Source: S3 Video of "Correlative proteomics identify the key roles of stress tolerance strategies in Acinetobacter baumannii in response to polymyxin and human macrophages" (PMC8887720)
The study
The authors use proteomics to examine how the multidrug-resistant bacterium A. baumannii AB5075 and human macrophage-like cells respond to each other and to the antibiotic polymyxin B, then test transposon mutants of the bacterium.

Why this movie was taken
It is one of six live-imaging movies comparing wild type and a spoT mutant at 0, 0.25 or 0.5 mg/L polymyxin B. This one is wild type with 0.25 mg/L (1×MIC, the minimum inhibitory concentration). Only bacteria are present, no macrophages. Log-phase cells are in RPMI medium with HEPES and 10% heat-inactivated serum in a channel slide at 37 °C. Single panel, greyscale, no fluorescent marker mentioned. 20× objective, one image every 10 min for about 24 h, played at 7 frames per second. The clock at lower left is in seconds. No scale bar is visible. The methods say baseline (0 h) images used untreated controls; whether this applies to the first frame is unclear.

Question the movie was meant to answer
How do the number and size of wild-type bacteria behave over 24 h at this polymyxin B concentration?

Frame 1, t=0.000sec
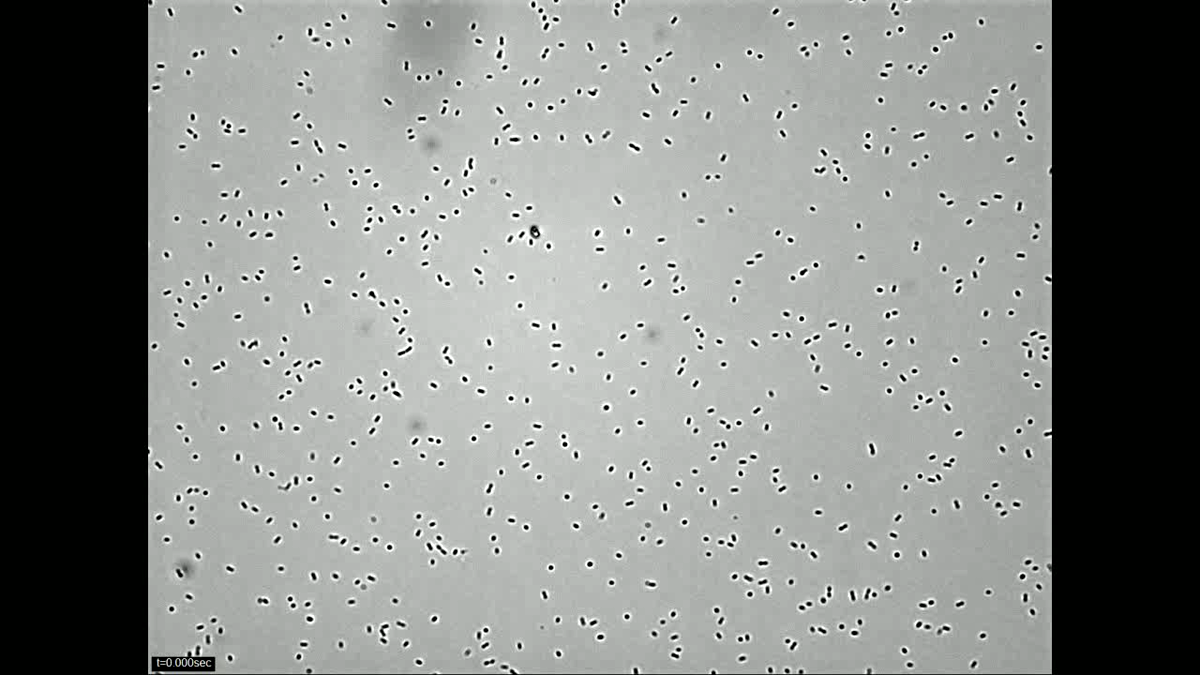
The system is a population of *Acinetobacter baumannii* AB5075, a Gram-negative coccobacillus that elongates into a short rod, builds a septum across its middle and splits. Its outer membrane carries lipooligosaccharide, whose negatively charged lipid A is held together by magnesium and calcium. Polymyxin B is known to bind lipid A, displace those ions and permeabilise first the outer and then the inner membrane. Survivors can repair the envelope or make lipid A less negative or, in this species, stop making it. This wild type has intact SpoT, which tunes the alarmone (p)ppGpp and so helps balance growth against stress survival. The movie asks whether division can outpace killing at 1×MIC, and whether cell size changes when the envelope is under attack.

At the start, the population looks intact and recently dividing. Hundreds of cells lie scattered, mostly alone, and nearly all are compact and dark, as expected of dense, unlysed cytoplasm. Round to short-rod profiles sit beside longer, pinched pairs, consistent with a log-phase mix of division stages, though some round ones may be rods seen end-on. I see no filaments, large clusters or widespread pale ghosts. The few fainter bodies could be damaged or merely out of focus. One frame cannot show growth, and it is unclear whether these cells have met the drug yet.

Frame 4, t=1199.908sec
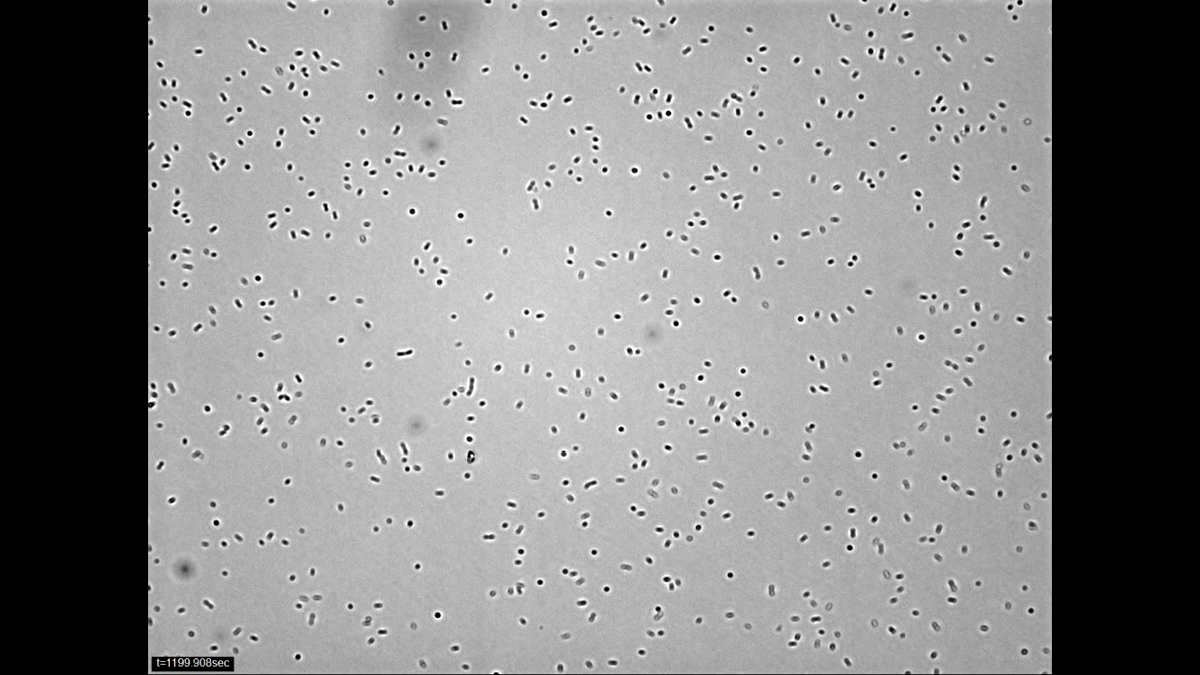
The population is still intact and barely expanding 20 minutes into the movie. About 580 to 630 cells are present at 0, 600 and 1200 s, whereas healthy log-phase cells would be expected to add noticeably to their number in that time. Polymyxin B, if it has reached the envelope, may already be slowing growth, or the cells may still be adjusting to the medium.

By 1200 s about a quarter of the cells look grey or hollow, which could suggest cytoplasm leaking through a permeabilised inner membrane. The pattern argues against that. Grey cells rise smoothly from about one in twenty at one corner of the field to about two in three at the opposite corner, and the cells also look broader. A tilted or slightly shifted focal plane does this, while lysis would leave dark and pale cells mixed at random. Killing of single cells cannot be excluded, because paleness alone does not report death.

Most bacteria are rearranged between images. One long cell pinched at its middle keeps its place from the start, probably attached to the surface, and shows neither growth nor separation so far, so its division may have stalled.

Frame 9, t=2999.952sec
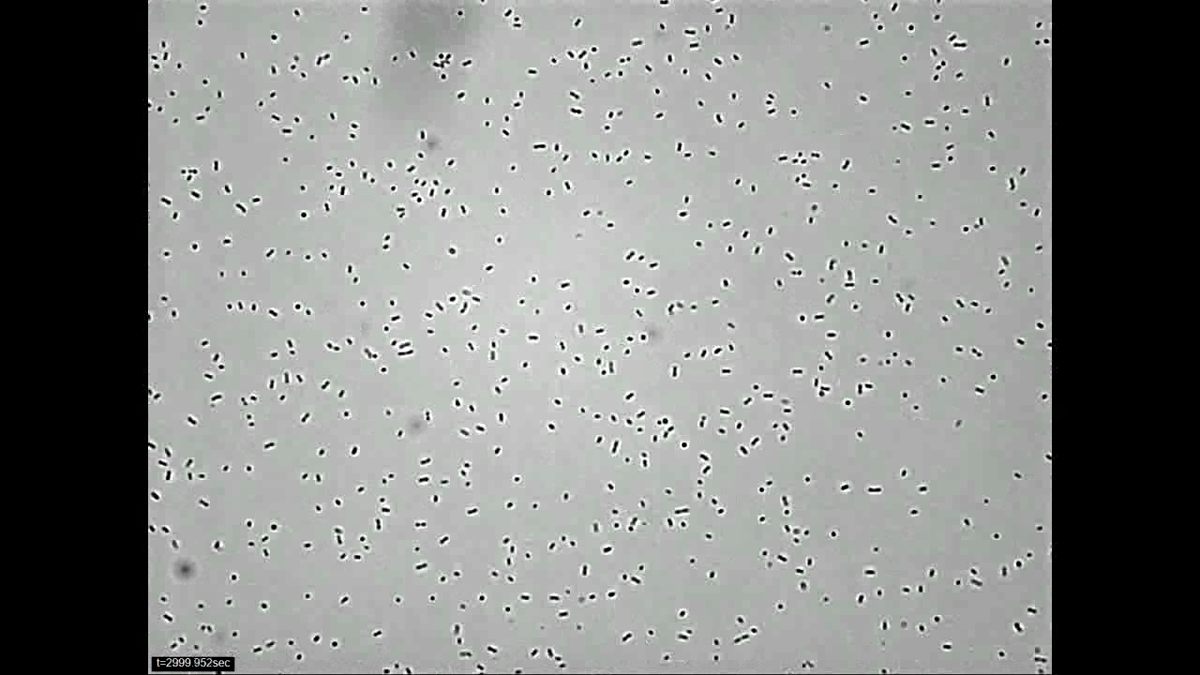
The population stays intact but does not multiply: about 600 dense, dark cells are present from 1200 to 3000 s. The grey look at 1200 s is gone by 1800 s with no loss of cells, as a focus change would give, since a lysed cell cannot readily refill with cytoplasm. The few grey bodies left could be damaged or out of focus.

The cells are elongating a little without adding to the count. The fraction of clearly rod-like or pinched cells rises from about 5% at the start to about 12% by 2400 to 3000 s. That fits biomass still being made while septation or separation is slowed, although exchange of cells by drift cannot be excluded. No long filaments appear.

The medium itself does not explain the halt. In the companion untreated movie the wild type more than doubles in view over the first 40 minutes in the same medium, so polymyxin B is probably holding growth back here, or killing offsets it. Settling may inflate the untreated rise. Dense cytoplasm argues against gross lysis, but cannot exclude outer-membrane damage or early death.

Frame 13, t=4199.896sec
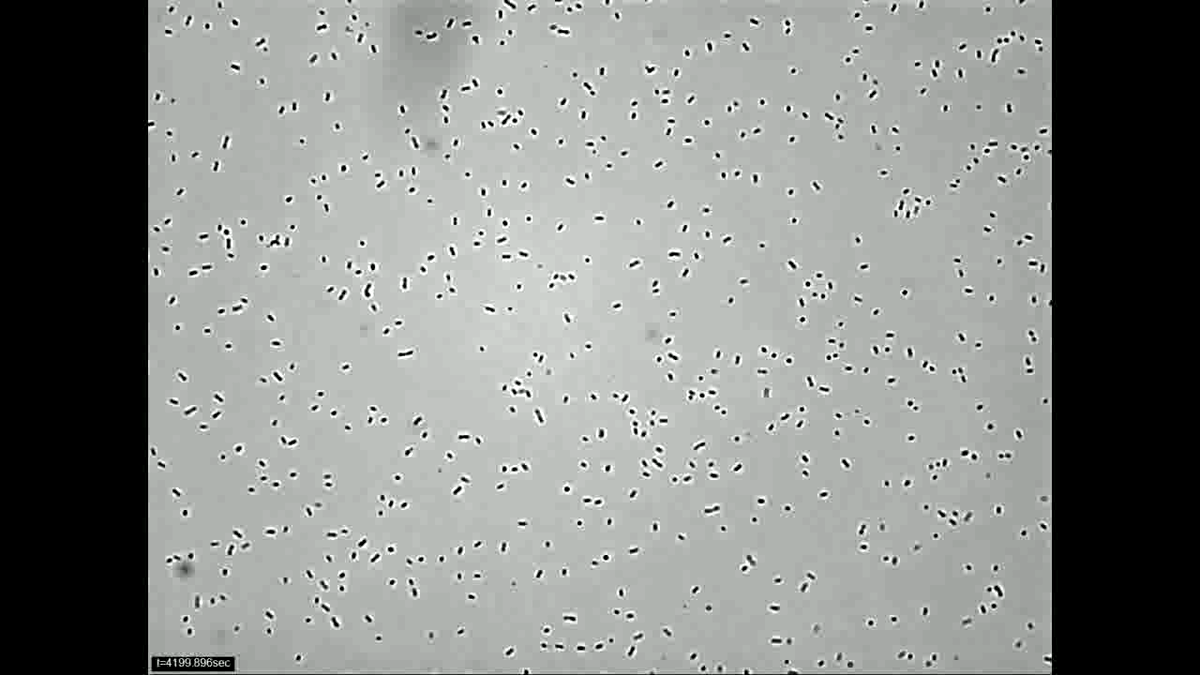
The population is still holding together under polymyxin B: from 3000 to 4200 s nearly all of about 600 cells stay dense and dark, and the few grey bodies do not accumulate. Ongoing lysis should leave more ghosts or fewer cells. Milder damage, such as outer-membrane leakage under repair, would not show here.

Short rods and pinched cells persist at about one in ten, so a general block at the septum, which would give filaments, is unlikely. One long, pinched cell tells more because it has kept its place since the start, probably attached to the surface. Over these 70 minutes it neither lengthens measurably nor separates, so this cell at least has stopped growing and its division has stalled. Most neighbours are rearranged each time. *Acinetobacter* lacks flagella, so diffusion, flow or weak attachment probably explains this.

Cell number shows no net gain. If the attached cell is typical, growth has largely halted, but division balanced by loss also fits, and the few loose groups could be siblings or chance neighbours.

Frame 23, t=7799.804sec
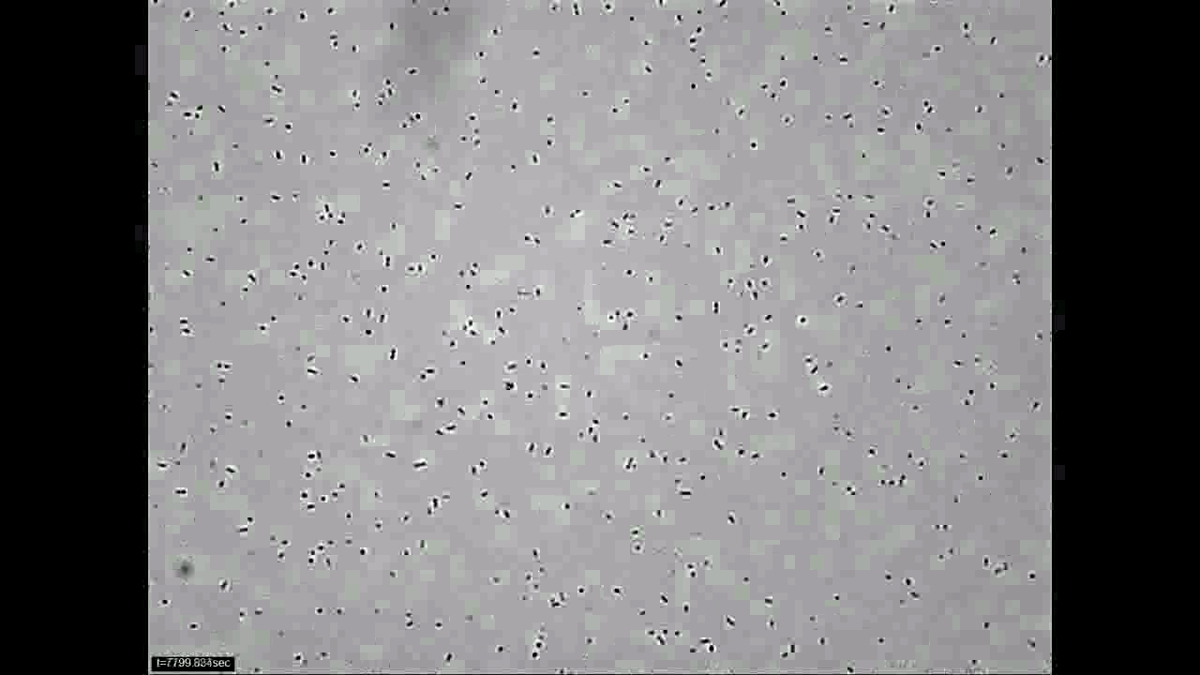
The bacteria are probably becoming smaller while the population fails to expand. Between 4200 and 7800 s the mix shifts gradually from short rods and pinched pairs toward compact, nearly round cells, and long cells become scarce. Cell number does not rise and may fall slightly. In other bacteria, slowed growth with division still completing gives shorter cells, and (p)ppGpp, which SpoT helps control, is one known brake on growth. Polymyxin stress or adjustment to the medium could trigger this here. Such divisions should add cells, so losses by drift, detachment or killing may be hiding the gain. Rods tilting upright, or weaker focus and compression, could exaggerate the shrinkage.

The attached pinched cell keeps its place until about 7200 s, then is gone by 7800 s. It may have divided or detached, and no pair of daughters can be identified. Most remaining cells are still dark, with some faint small bodies among them, so widespread lysis is not evident.

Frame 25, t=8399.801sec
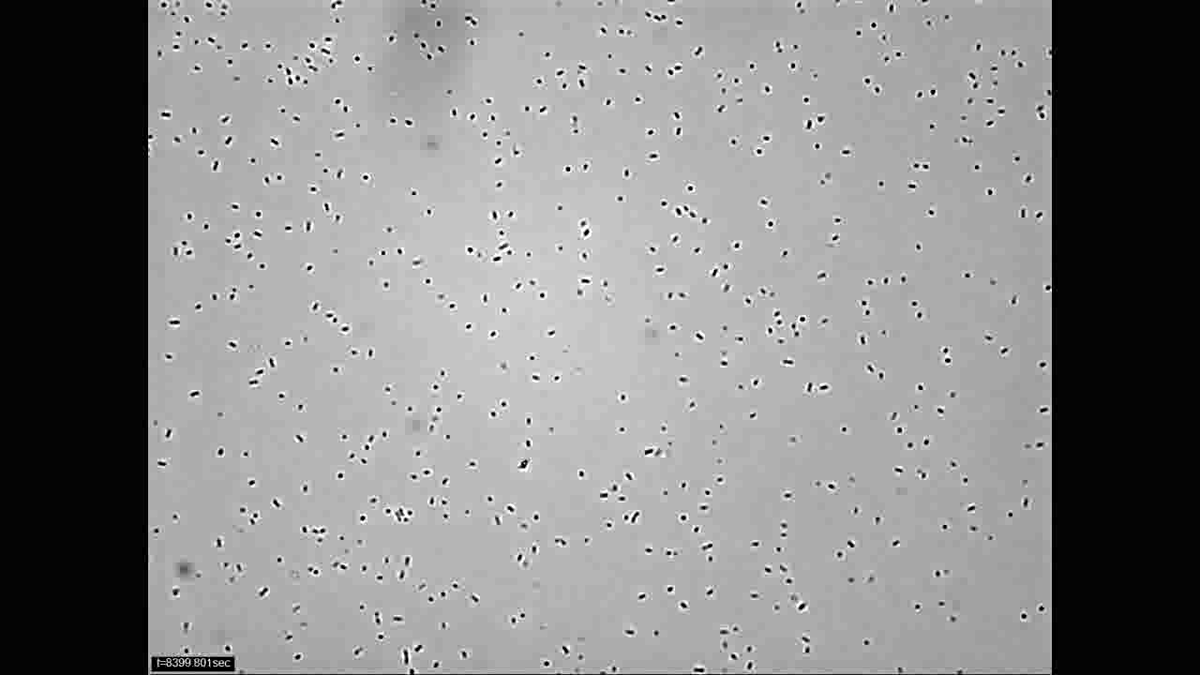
The population remains small-celled and mostly intact, neither expanding nor collapsing under polymyxin B. At 8400 s most cells are still compact, round to short-oval and dense, with only scattered short rods and pinched pairs. Because this image is sharper than the one at 7800 s, blur and compression are unlikely to explain all of the shortening, although rods standing on end could still look round. Reduced elongation with division still completing remains a plausible cause, but no cell is seen dividing here.

Cell number is roughly unchanged over these ten minutes, so the possible slight fall noted earlier is not clearly continuing. A few faint grey bodies sit among dark neighbours and could be damaged or out of focus. They remain a minority, which argues against a wave of lysis, but dense cells are not necessarily growing or undamaged. Nearly all cells have been rearranged again, so gains and losses cannot be traced.

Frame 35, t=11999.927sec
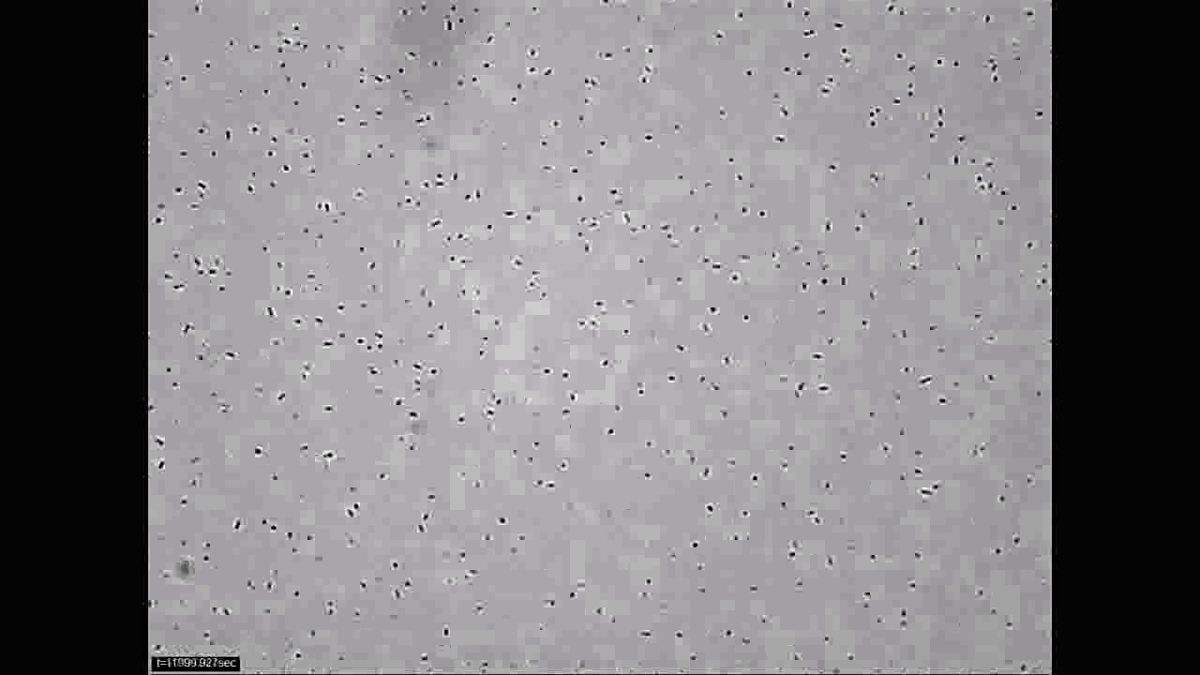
The population is still in standoff with polymyxin B: about 560 to 640 cells are in view from 8400 to 12000 s, with neither multiplication nor collapse. The medium is not what restrains them, because in the companion untreated movie the wild type rises from under 800 to more than 5000 cells in view within two hours. Polymyxin B therefore probably stops most growth, or births are offset by death or drift.

Most cells remain single, compact and dark, with few short rods and pinched pairs. No clusters or spreading ghosts appear, which argues against mass lysis.

The shortening has nearly run its course. Typical cells measure about a fifth less in length than in the first hour, and from about 10,000 s the value hardly changes. Coarse compression makes them look smaller still at 12000 s, but their measured length is hardly less than at 8400 s. Cells that stop elongating and finish or abandon division would settle at such a minimum size. Rods standing on end remain possible. Nearly all cells are rearranged between images, so no individual fate can be traced.

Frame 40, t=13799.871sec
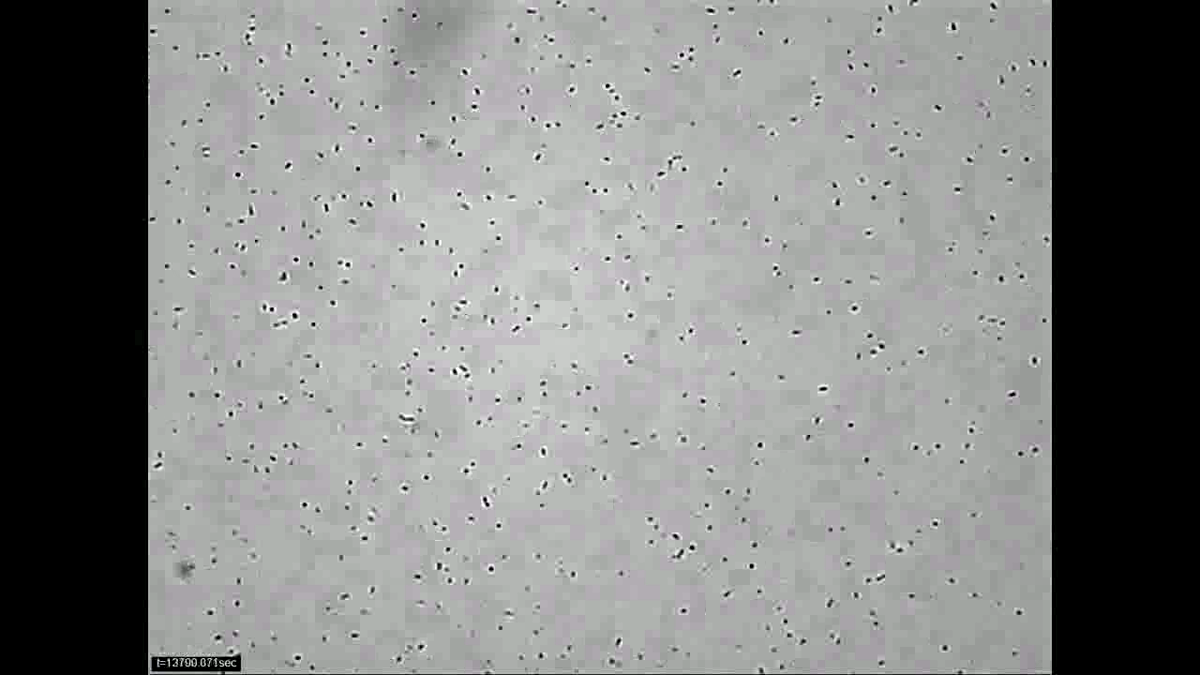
The population is still holding level under polymyxin B, with most cells intact and neither net growth nor collapse from 12000 to 13800 s. The sharper image at 12600 s shows about 600 cells, nearly all dense and dark. Most are round to short-oval with few pinched pairs, and their length matches that of the preceding half hour. The compact shape is therefore a stable state and not an effect of image quality. It fits slowed elongation with division completed, though upright rods remain an alternative.

One long, slightly curved cell appears at 13200 s, and a similar one lies elsewhere at 13800 s. It could be the same cell drifting, a cell delayed in septation, or unseparated daughters. So rare a form argues against a general division block.

Faint bodies are scattered but do not clearly accumulate, so progressive lysis is not evident. Slow growth and births balanced by losses both still fit.

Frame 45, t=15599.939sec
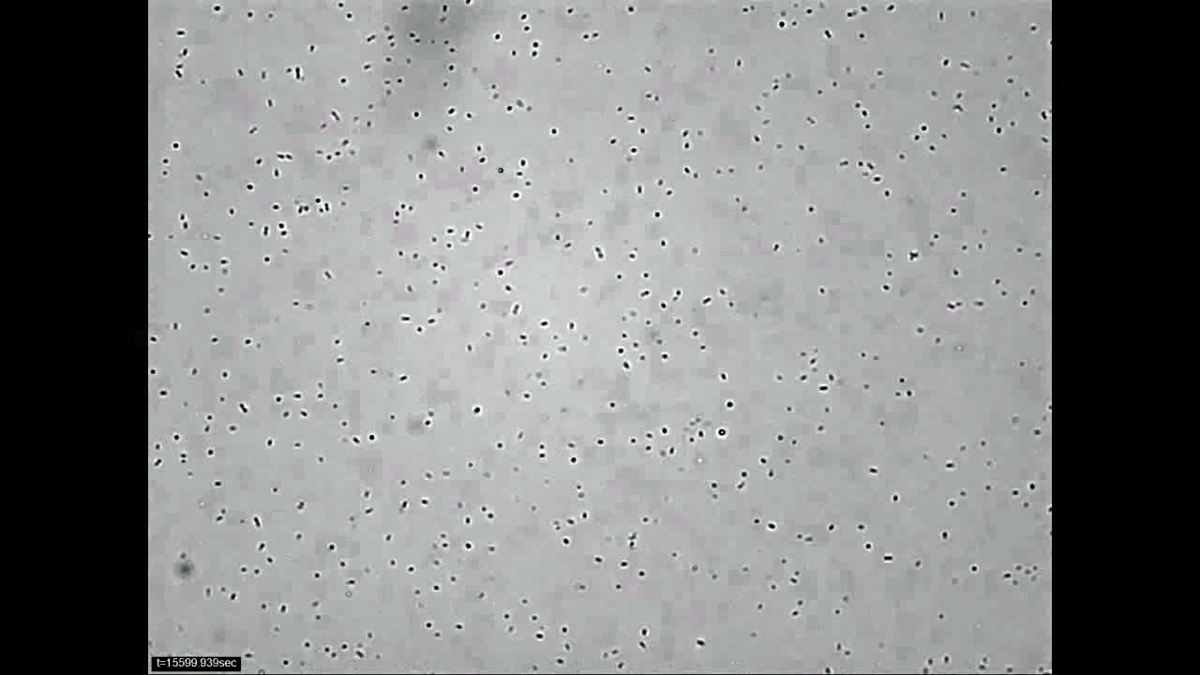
The population stays in balance under polymyxin B, with no clear net growth or collapse from 13800 to 15600 s. Several hundred cells remain, nearly all separate and most still dense. Any small drop in number is hard to trust, because compression specks and faint cells vary between images.

In the sharp view at 15600 s most cells are round to short-oval, with a minority of short rods and few pinched pairs, so the shift toward compact cells persists. A long cell at 14400 s is not recognisable afterwards. It may have drifted away or divided, but lone long forms still look like exceptions rather than a general division block.

A few round bodies now show a dark rim around a bright centre, one at about 15000 s and two at 15600 s. They could be cells swelling as polymyxin weakens the envelope, but cells floating above the focal plane would look much the same. So few, beside many dense neighbours, do not indicate spreading lysis.

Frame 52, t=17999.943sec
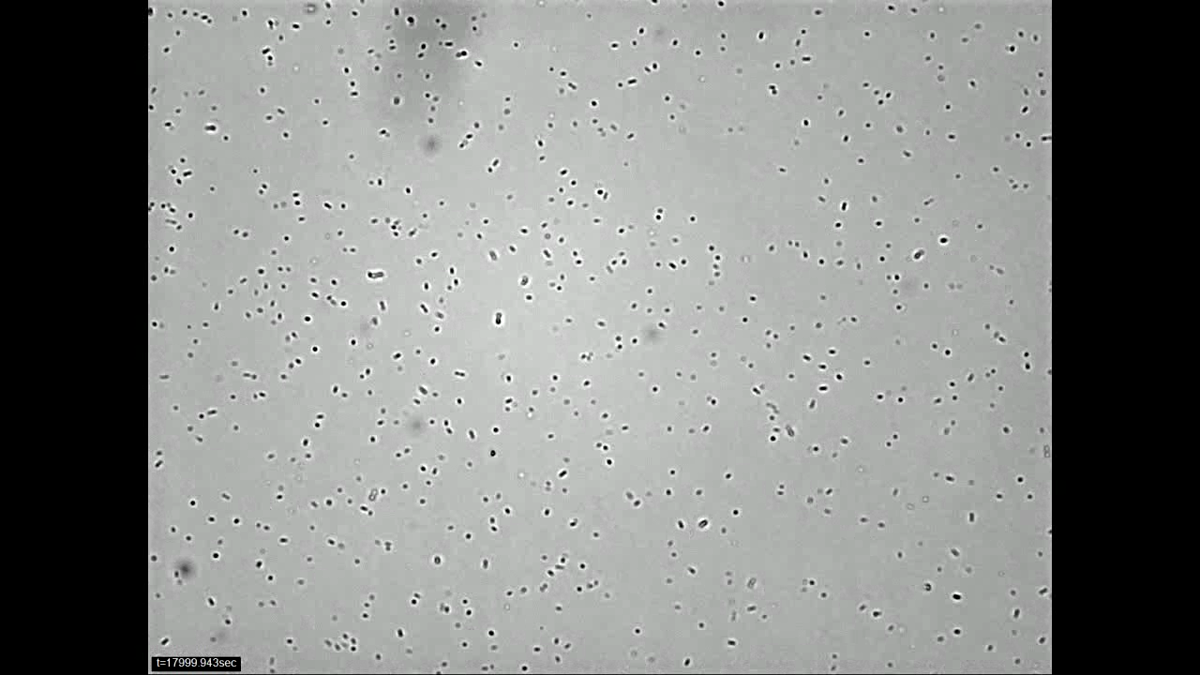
The population still holds nearly level under polymyxin B, but a minority of cells may be starting to change their envelope or division. From 16800 s, and more clearly at 17400 and 18000 s, a few larger two-lobed bodies appear among the compact cells. Some are dark and broad, others pale-centred outlines. Dividing cells that widen or fail to separate could look like this, as could cells whose weakened envelope lets them swell or leak. Cells above or below focus remain an alternative for the pale ones, and less compression now also reveals faint bodies. The dark, broad pairs are harder to explain by focus alone.

Most cells remain dense, separate and round to short-oval, with some short rods and pinched pairs, so neither mass lysis nor a general division block is evident. Cell number shows no convincing change: the count is about a twentieth higher than at 15600 s, within what clearer images could add. Positions are reshuffled between images, so I cannot tell whether the larger forms arose here or drifted in.

